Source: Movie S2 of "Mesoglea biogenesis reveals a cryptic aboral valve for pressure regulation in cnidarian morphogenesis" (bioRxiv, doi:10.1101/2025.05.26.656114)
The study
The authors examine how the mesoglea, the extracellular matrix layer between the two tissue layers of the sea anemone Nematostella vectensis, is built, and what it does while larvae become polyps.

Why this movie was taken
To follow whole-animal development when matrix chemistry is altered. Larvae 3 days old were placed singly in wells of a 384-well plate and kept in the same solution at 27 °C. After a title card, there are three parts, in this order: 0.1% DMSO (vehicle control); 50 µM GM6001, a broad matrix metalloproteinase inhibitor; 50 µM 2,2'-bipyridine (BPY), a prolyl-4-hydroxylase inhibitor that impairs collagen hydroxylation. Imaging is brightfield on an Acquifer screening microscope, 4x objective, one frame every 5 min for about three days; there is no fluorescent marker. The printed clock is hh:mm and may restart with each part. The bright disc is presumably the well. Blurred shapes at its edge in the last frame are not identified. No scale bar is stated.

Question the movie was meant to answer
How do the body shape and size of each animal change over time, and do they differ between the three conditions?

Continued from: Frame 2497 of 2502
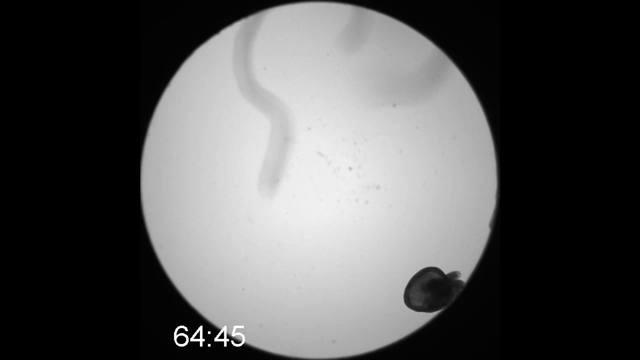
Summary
Each larva remodels two epithelia around the mesoglea, then works as a muscular, fluid-filled polyp. The control is a compact, yolk-rich planula until about 14 h, elongates and has tentacle buds by 21:40, settles, and carries four long tentacles by 44:10. Its estimated volume roughly doubles by about 45 h, so it fills as well as reshapes. Its clearing column then cycles between shortening and extension, reaching 0.67 of the well by 65:00, with one deep withdrawal at 63:20 that reverses within 25 minutes.

The GM6001 animal shows bumps by 07:10, reaches 0.28-0.31 between 28 and 38 h, then shrinks to about 0.2 without widening, with knob-like tentacles. The BPY animal buds by 11:25 and reaches about 0.32 by 20-25 h. Between 25:10 and 25:35 it loses about a quarter of its estimated volume and never regains it; from about 38:30 it shortens and widens at constant volume into a sac. Pharynx and mesenteries form in all three, so differentiation proceeds while lasting elongation fails. Probably elongation needs both matrix removal and collagen supply, but brightfield cannot show the mesoglea.

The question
Yes, shape and size differ between these three animals, and the movie shows it clearly at that level. The control becomes long, slender and long-tentacled (frames 619-871). The GM6001 polyp stops at under half that length and later shrinks, with tentacle knobs (frames 1471-1687). The BPY polyp elongates, drops in volume in one step (frames 2021-2026), then rounds up (frames 2186-2497). The gap between control and treated lengths exceeds the control's ordinary swings; only its brief withdrawal at 63:20 overlaps them.

For the conditions as such, the answer is partial: one animal each, differing starting stages, lengths relative to the well, volume only estimated from outlines by assuming a round body, and bodies partly hidden at the wall. The movie does not show whether altered collagen, muscle tone or off-target effects cause these shapes.

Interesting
First, the BPY animal loses size in two different ways: a step in volume without widening at 25 h, then shortening with widening from 38:30. The first is probably escape of cavity fluid, the second a change in wall mechanics or muscle tone. I am confident about the two phases, not the outlet, because no plume is visible here; another movie of this study shows particles leaving the aboral end of a shrinking BPY polyp. Dye injected into the cavity and imaged every few seconds would show where and when it escapes.

Second, the wall becomes wavy or scalloped after volume falls, in the BPY animal from 25:35 and in the GM6001 animal by 59:15. Slack tissue around a smaller cavity could explain both, without a stiff wall. Confidence is low; controlled re-inflation after magnesium chloride relaxation would separate slackness from stiffness and muscle tone.

Third, neither treated polyp stays settled. The GM6001 animal leaves its stretch of wall at 38:25, just as its size starts to fall, and the BPY animal travels oral end leading after 56:25, although planulae generally swim aboral end first. Adhesion or ciliary polarity may be altered, or a shrinking body may lose its hold. I am confident about the travel, not its cause; ciliary imaging and detachment assays on many animals would test it.

